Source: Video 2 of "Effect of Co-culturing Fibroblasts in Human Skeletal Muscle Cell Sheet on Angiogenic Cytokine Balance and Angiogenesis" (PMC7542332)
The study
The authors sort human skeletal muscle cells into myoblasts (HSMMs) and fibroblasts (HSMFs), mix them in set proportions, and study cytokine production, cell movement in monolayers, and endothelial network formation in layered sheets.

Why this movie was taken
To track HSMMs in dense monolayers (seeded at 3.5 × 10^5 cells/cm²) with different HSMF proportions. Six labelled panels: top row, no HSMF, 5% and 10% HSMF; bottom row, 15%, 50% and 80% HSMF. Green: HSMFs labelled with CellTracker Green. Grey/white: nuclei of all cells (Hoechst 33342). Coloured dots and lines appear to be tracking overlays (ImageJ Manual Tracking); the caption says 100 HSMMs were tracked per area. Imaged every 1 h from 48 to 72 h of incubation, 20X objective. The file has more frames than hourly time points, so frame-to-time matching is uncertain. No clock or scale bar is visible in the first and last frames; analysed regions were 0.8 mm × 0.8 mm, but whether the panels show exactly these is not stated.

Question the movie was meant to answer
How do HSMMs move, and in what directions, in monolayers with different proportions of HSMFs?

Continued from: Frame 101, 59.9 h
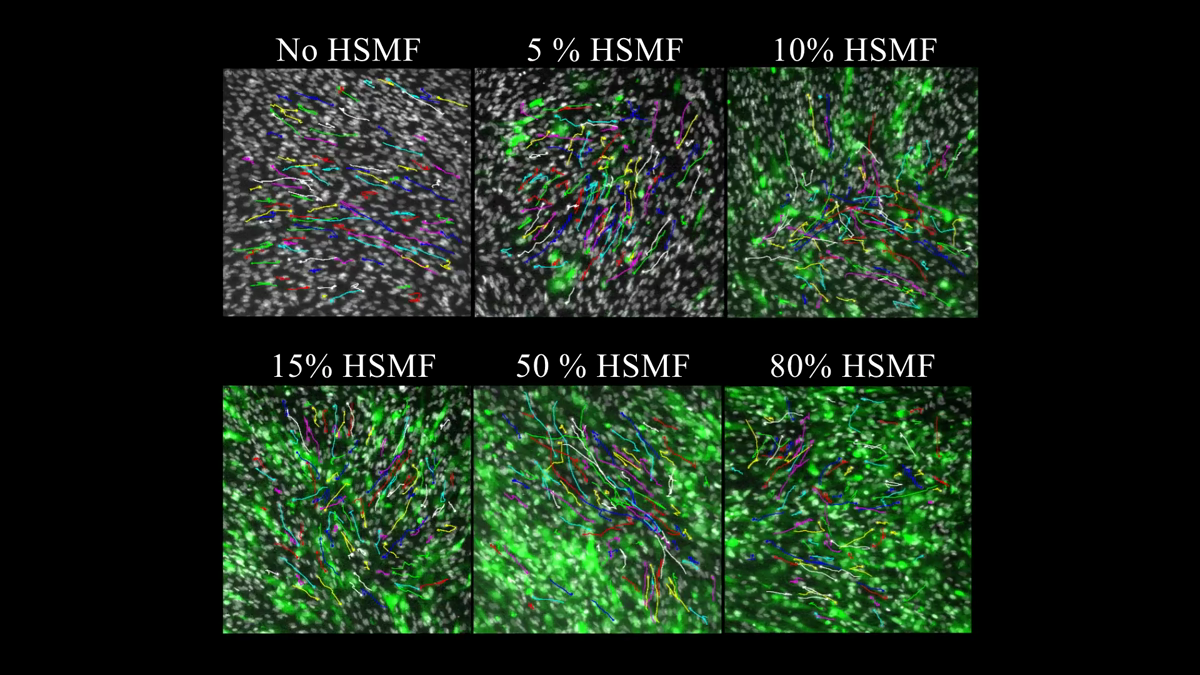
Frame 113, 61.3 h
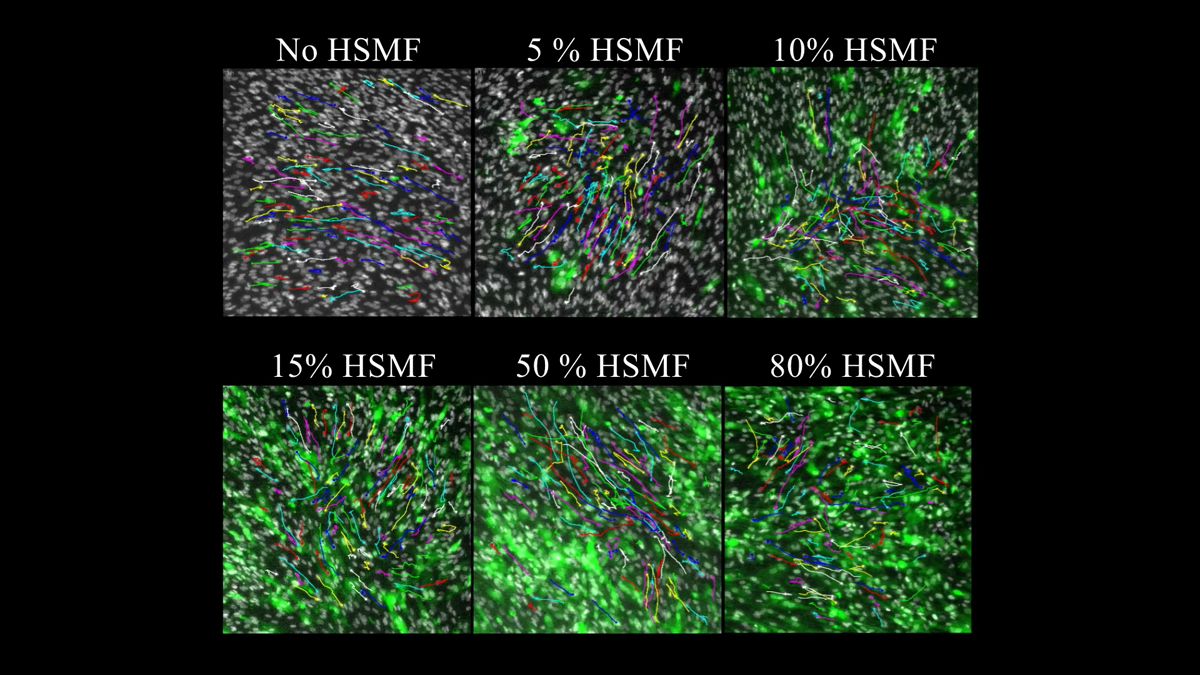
The myoblasts are mostly adding small steps to paths they already had, so the layers keep rearranging without reorganising. Without HSMFs the nuclei and the newest track segments still share the shallow slant, and at 15% nuclei and tracks keep the fan, which supports continued lengthwise guidance by aligned neighbours.

The clearest exception is at 5%, where a myoblast above the central stream now has a star-shaped track, with short excursions in several directions that bring it back near its origin. This cell is motile but not persistent: it probably forms a new front repeatedly and is turned back by its neighbours. At 15% the looped myoblast likewise remains close to its earlier position, and at 80% the dense knot gains little distance. Such confined cells occur at low and high HSMF shares, so local crowding or unstable polarity explains them at least as well as fibroblast contact.

Labelled HSMFs at 10% and 15% again change outline modestly, while the broad patch at 50% persists.

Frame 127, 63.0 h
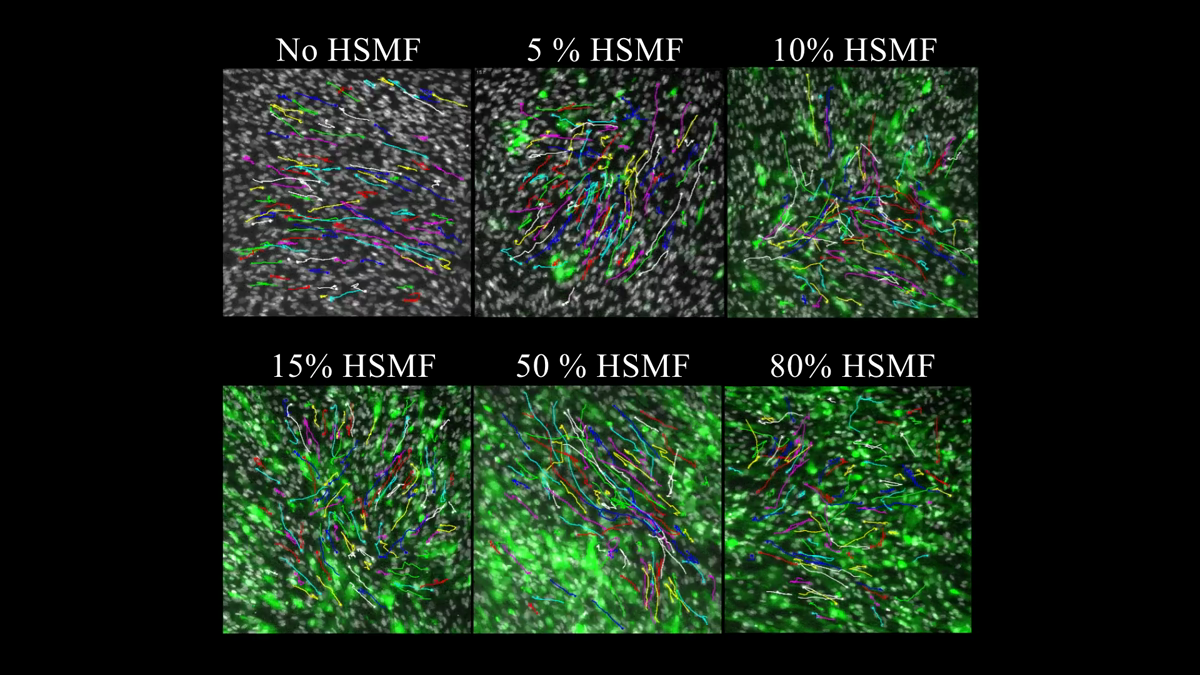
The myoblasts move little in two small updates, probably two hourly steps, and again some crawl without getting anywhere. At 50% HSMF, a myoblast just below the central diagonal has a track that bent back from about 55 h and closed into a loop by about 61 h; it has now returned to its own earlier path, beside another marked cell that has hardly left its starting place. Their neighbours keep the diagonal heading. Similar turning was already visible with no HSMFs and at 15%, so losing persistence seems to be a local event within an otherwise aligned layer, probably when a cell repolarises or is blocked. Confinement need not last: without HSMFs, the looped myoblast begins to edge out of its loop, back along the shared slant. At 5%, the star-shaped track still has no net advance.

At 15%, a labelled HSMF beside the oblique tracks becomes bright and compact in the last update. It may have withdrawn its processes, but no spread precursor is clear, and rounding before division or a shift in focus is possible; no division is visible. The surrounding nuclei and tracks keep the fan, so this change does not visibly disturb its neighbourhood. The nuclei without HSMFs also keep their shared slant.

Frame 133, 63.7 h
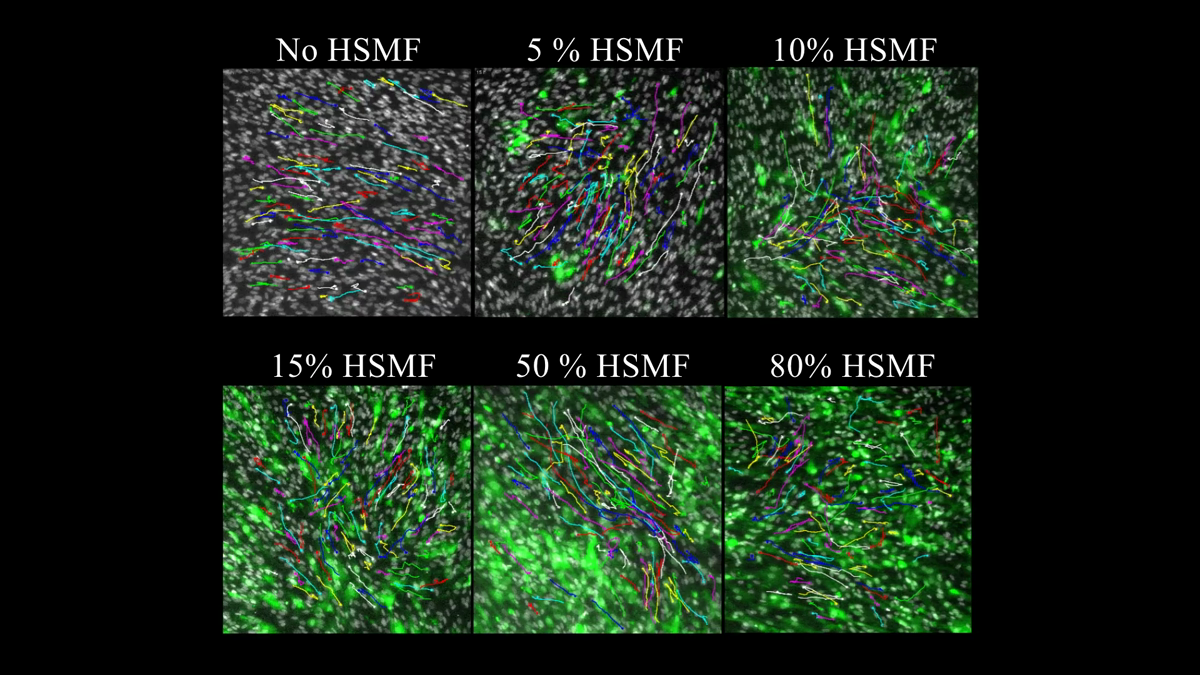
The layers show no new step in this interval: nuclei, labelled HSMFs and tracks all keep their positions, so one hourly image is probably being held and this says nothing about whether the cells paused. The shared slant without HSMFs, the 15% fan and the 50% diagonal therefore stand as they did at 63 h.

The held image is still useful for comparing cell types. At 80% HSMF, many nuclei and labelled HSMFs in the lower and right-hand parts of the layer are elongated along a shallow axis, and several myoblast tracks low in the field run the same way. Fibroblasts and myoblasts therefore seem to align together here, probably by packing side by side, which would let HSMFs take part in local order rather than only obstruct movement. Which cell type sets the axis cannot be told. Farther up, the oblique bundle crosses that shallow axis, and the dense knot has gained little distance, so shared alignment does not govern every path.

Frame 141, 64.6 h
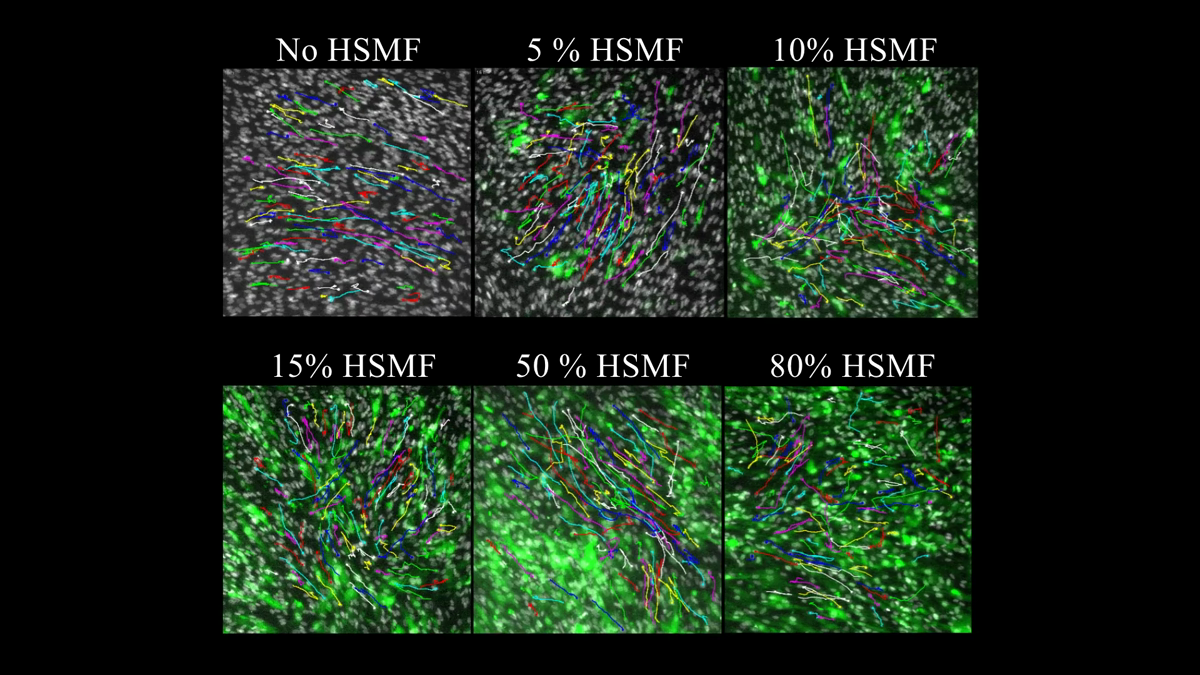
The layers again change little: myoblasts add only short segments to their tracks, and no neighbourhood takes on a new axis. Without HSMFs the nuclei still share the shallow slant, and at 15% they keep the fan, so cells continue to slip along neighbours that are already aligned. At 5% the star-shaped track still goes nowhere beside the longer central paths.

At 15%, labelled HSMFs again shift and change outline within the fan, so small-scale fibroblast activity continues even as net myoblast travel stays low.

At 50%, the broad HSMF patch alongside the myoblast diagonal has neither dispersed nor clearly invaded the weakly labelled region. Mostly lengthwise sliding over modest distances would mix the two populations slowly, which probably explains this persistence; preferential adhesion between like cells is another possibility. Its patchy brightness probably also reflects unequal dye content and focus, so it is not a measure of fibroblast number.

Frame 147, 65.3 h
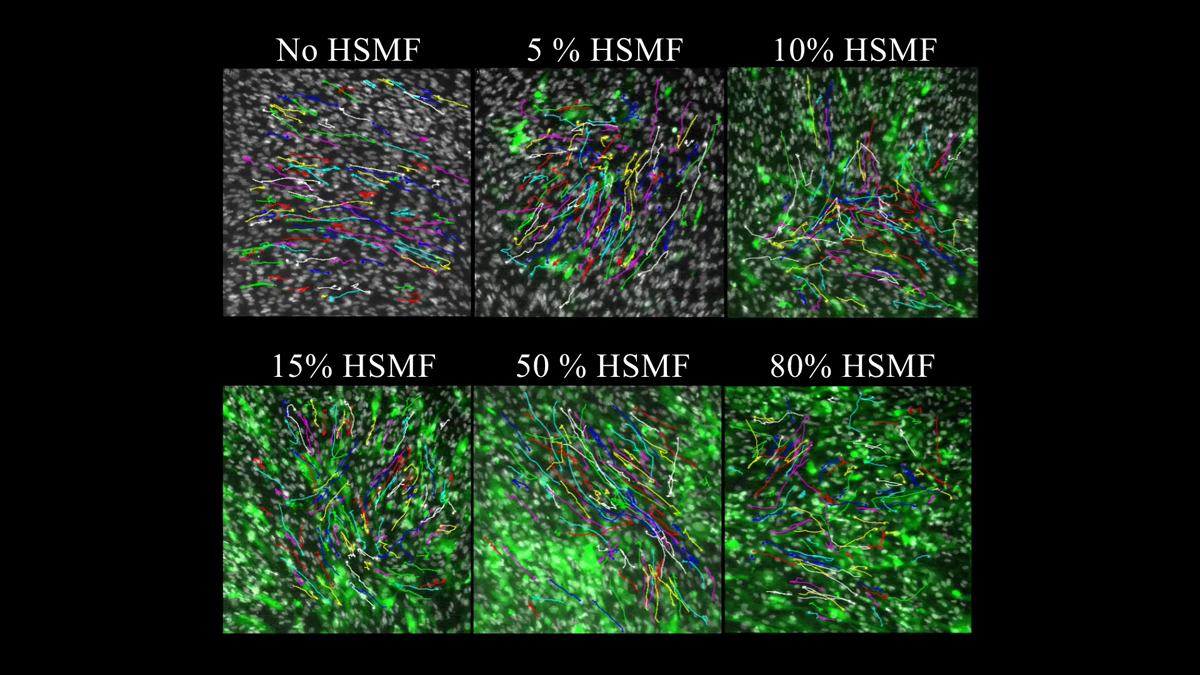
The monolayers hold their arrangement, and myoblasts add at most short segments to their paths. The nuclei keep the shared shallow slant without HSMFs and the fan at 15%, so neighbours are still steering cells along existing axes.

The accumulated tracks now allow a rough estimate of pace. If each panel is the 0.8 mm analysis region, the longest clear paths, such as one on the oblique flank at 5%, span roughly 0.2–0.3 mm in about 17 h, or some 10–20 µm per hour. That flank cell made most of its advance after about 57 h, with some runs near 30 µm per hour, so its average hides bursts and pauses. Most myoblasts have gained far less. In other work, C2C12 myoblasts closed a scratch at about 11–14 µm per hour [PMC12717140], so the fastest cells here are not obviously slowed by crowding; waiting for neighbours and turning back more probably limit the rest.

At 15%, a labelled HSMF beside the oblique tracks brightens while the nearby paths keep their heading. A compact cell has occupied this spot since about 60 h, so it was already rounded rather than newly retracting, and it lies over 100 µm from the one that brightened at 63 h.

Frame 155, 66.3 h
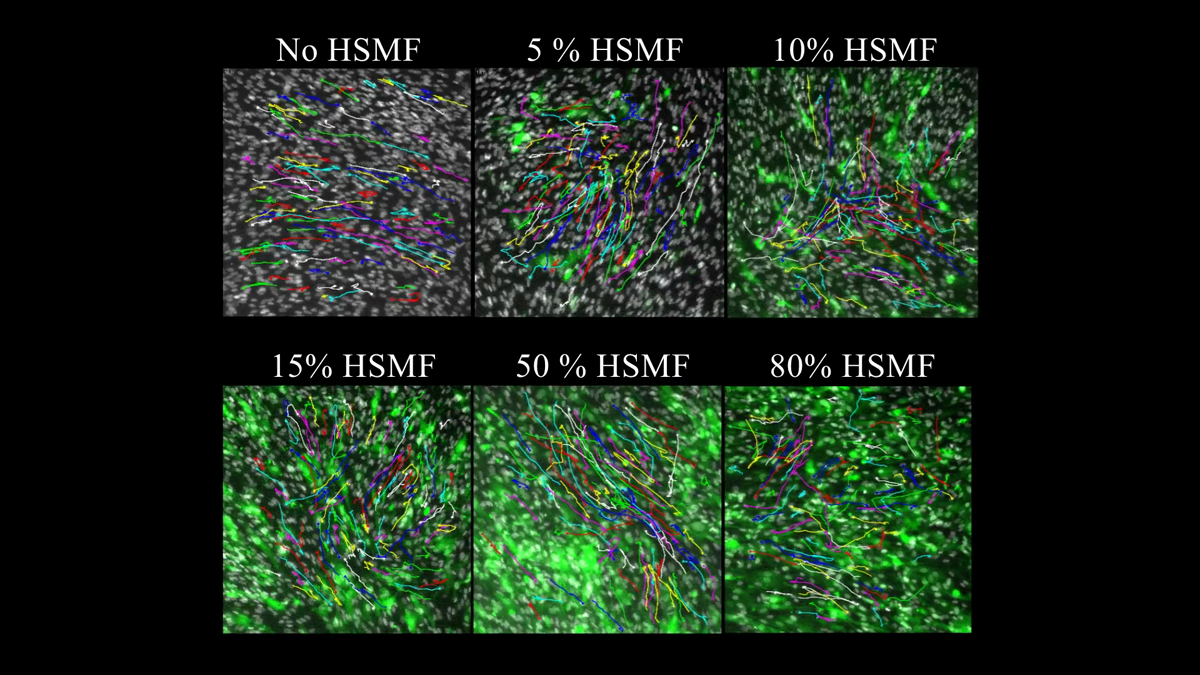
The myoblasts add one small step, probably a single hourly image, and some now show that a shared axis does not impose a shared direction. Without HSMFs, the myoblast that had looped low in the field since about 57 h has left its loop, drawing a hairpin whose newer leg runs back along the shallow slant, past where the cell began; the latest step is about 20 µm, or one nuclear length. At 15%, another narrow hairpin near the top of the steep flank shows a similar earlier reversal. This is what a layer with nematic order would allow: neighbours fix the line of travel, but a myoblast can swap front and rear and slide back along it. Such reversals cost net distance without disturbing alignment, and the HSMF-free example needs no fibroblast. It also shows that a confined cell can recover persistence.

HSMFs again change more visibly. At 15%, labelled cells beside the oblique tracks shift and brighten in the same update, and the upper group at 5% changes outline, probably through crawling and retraction. The surrounding axes hold in both layers.

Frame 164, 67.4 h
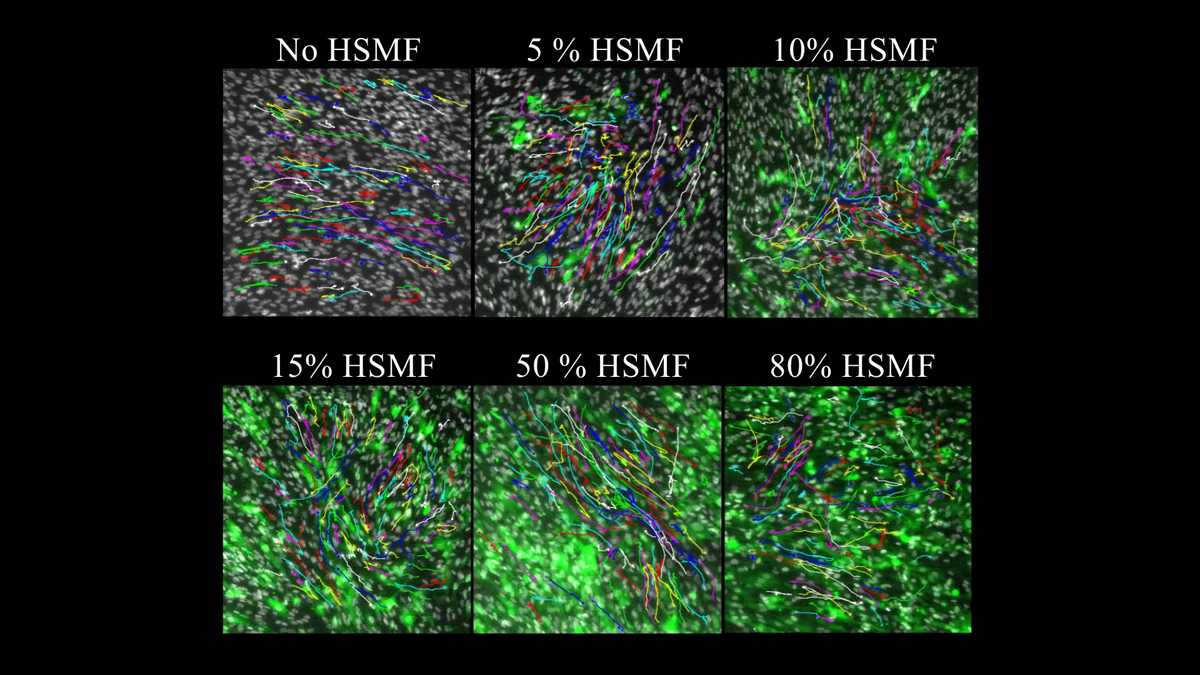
The myoblasts take one further small step, and the once-looped cell in the HSMF-free layer now has better support as a true reversal: the hairpin's newer leg lengthens again along the shallow slant, by about another nuclear length. This cell has kept its new heading for several updates, so it probably swapped front and rear and repolarised stably, rather than being briefly pushed back by neighbours. The surrounding nuclei keep their alignment, softened only by focus.

At 5%, myoblasts on the left flank of the steep central paths make the clearest gains, the largest about two nuclear lengths, along the oblique axis they already followed. Local guidance therefore still permits occasional fast slips.

At 15%, labelled HSMFs beside the oblique tracks again shift and change outline while the fan holds, consistent with fibroblast remodelling that leaves the wider order intact.

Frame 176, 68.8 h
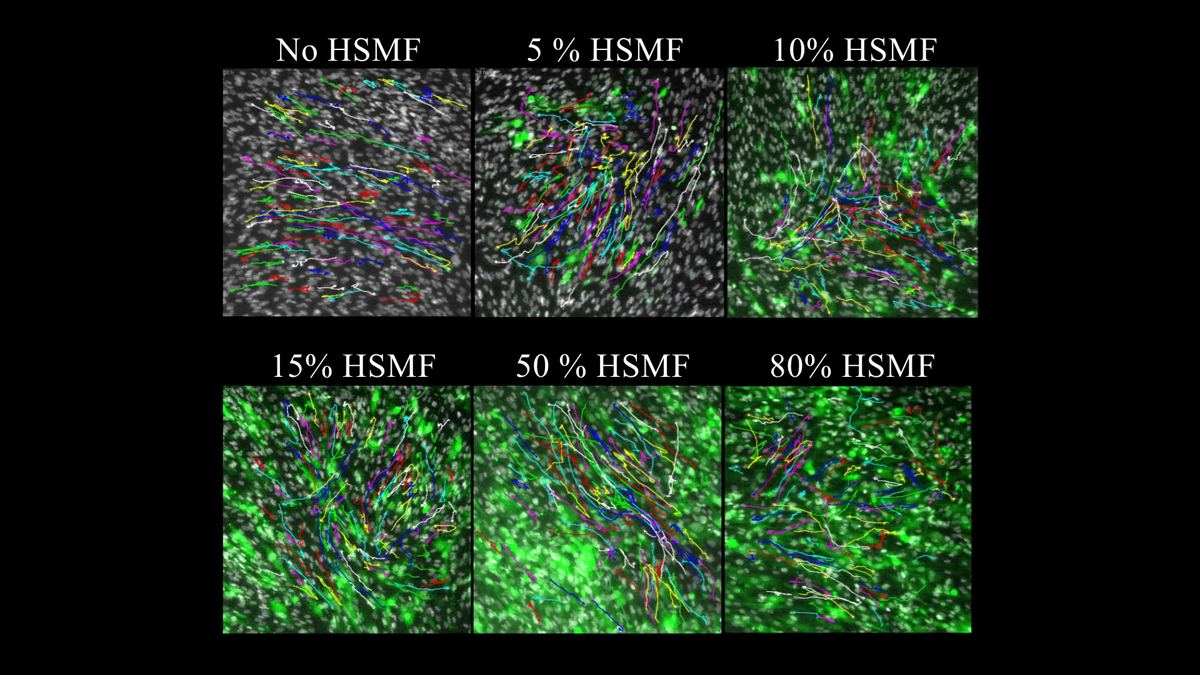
The myoblasts take one small step, probably a single hourly image, and the layers keep their local order. Without HSMFs, the reversed myoblast low in the field lengthens the newer leg of its hairpin only slightly, by about 10 µm, half or less of its previous steps. It keeps its new heading but is slowing, perhaps because cells ahead have not yielded.

At 50%, the compact, star-like pattern below the diagonal comes from several myoblasts, not one. A marked cell has stayed within a few nuclear lengths of its start, while the neighbour that looped earlier has moved off to one side, and a third cell's path reaches the same spot. So confinement and onward travel occur side by side, close to well-aligned cells on the diagonal, and a compact knot of track need not be a single trapped cell.

At 15%, the compact labelled HSMF among the oblique tracks stays bright and almost in place as nearby HSMFs shift. Its rounding has lasted many hours, unlike a brief retraction. The fan persists around it.

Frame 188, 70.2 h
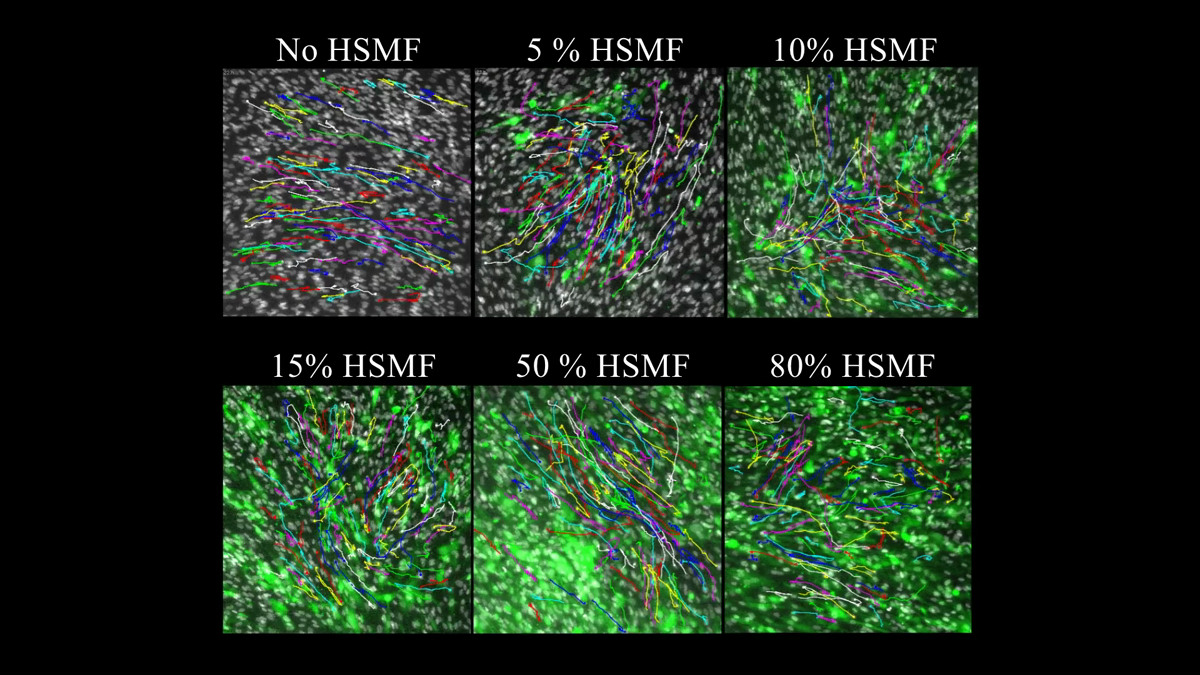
The layers keep their arrangement while myoblasts take about two small steps, and nuclei without HSMFs still share the shallow slant. The reversed myoblast low in that field now gains little if any distance, so its renewed heading may be slowing as neighbours block it.

At 15%, the accumulated tracks refine my description of the fan. Its steep and oblique flanks do not simply diverge: several myoblasts have followed curved paths that join them across the lower part, giving a cup-like arrangement. Cells there probably turn gradually because the local axis bends, rather than repolarising sharply. In other dense spindle-cell layers, such curvature can surround a topological defect, but whether one lies here is a guess.

Labelled HSMFs inside this bend again shift and change outline, most clearly in the later update, without visibly altering the tracks around them. Fibroblast remodelling and the wider alignment thus still look only loosely coupled over an hour or two.

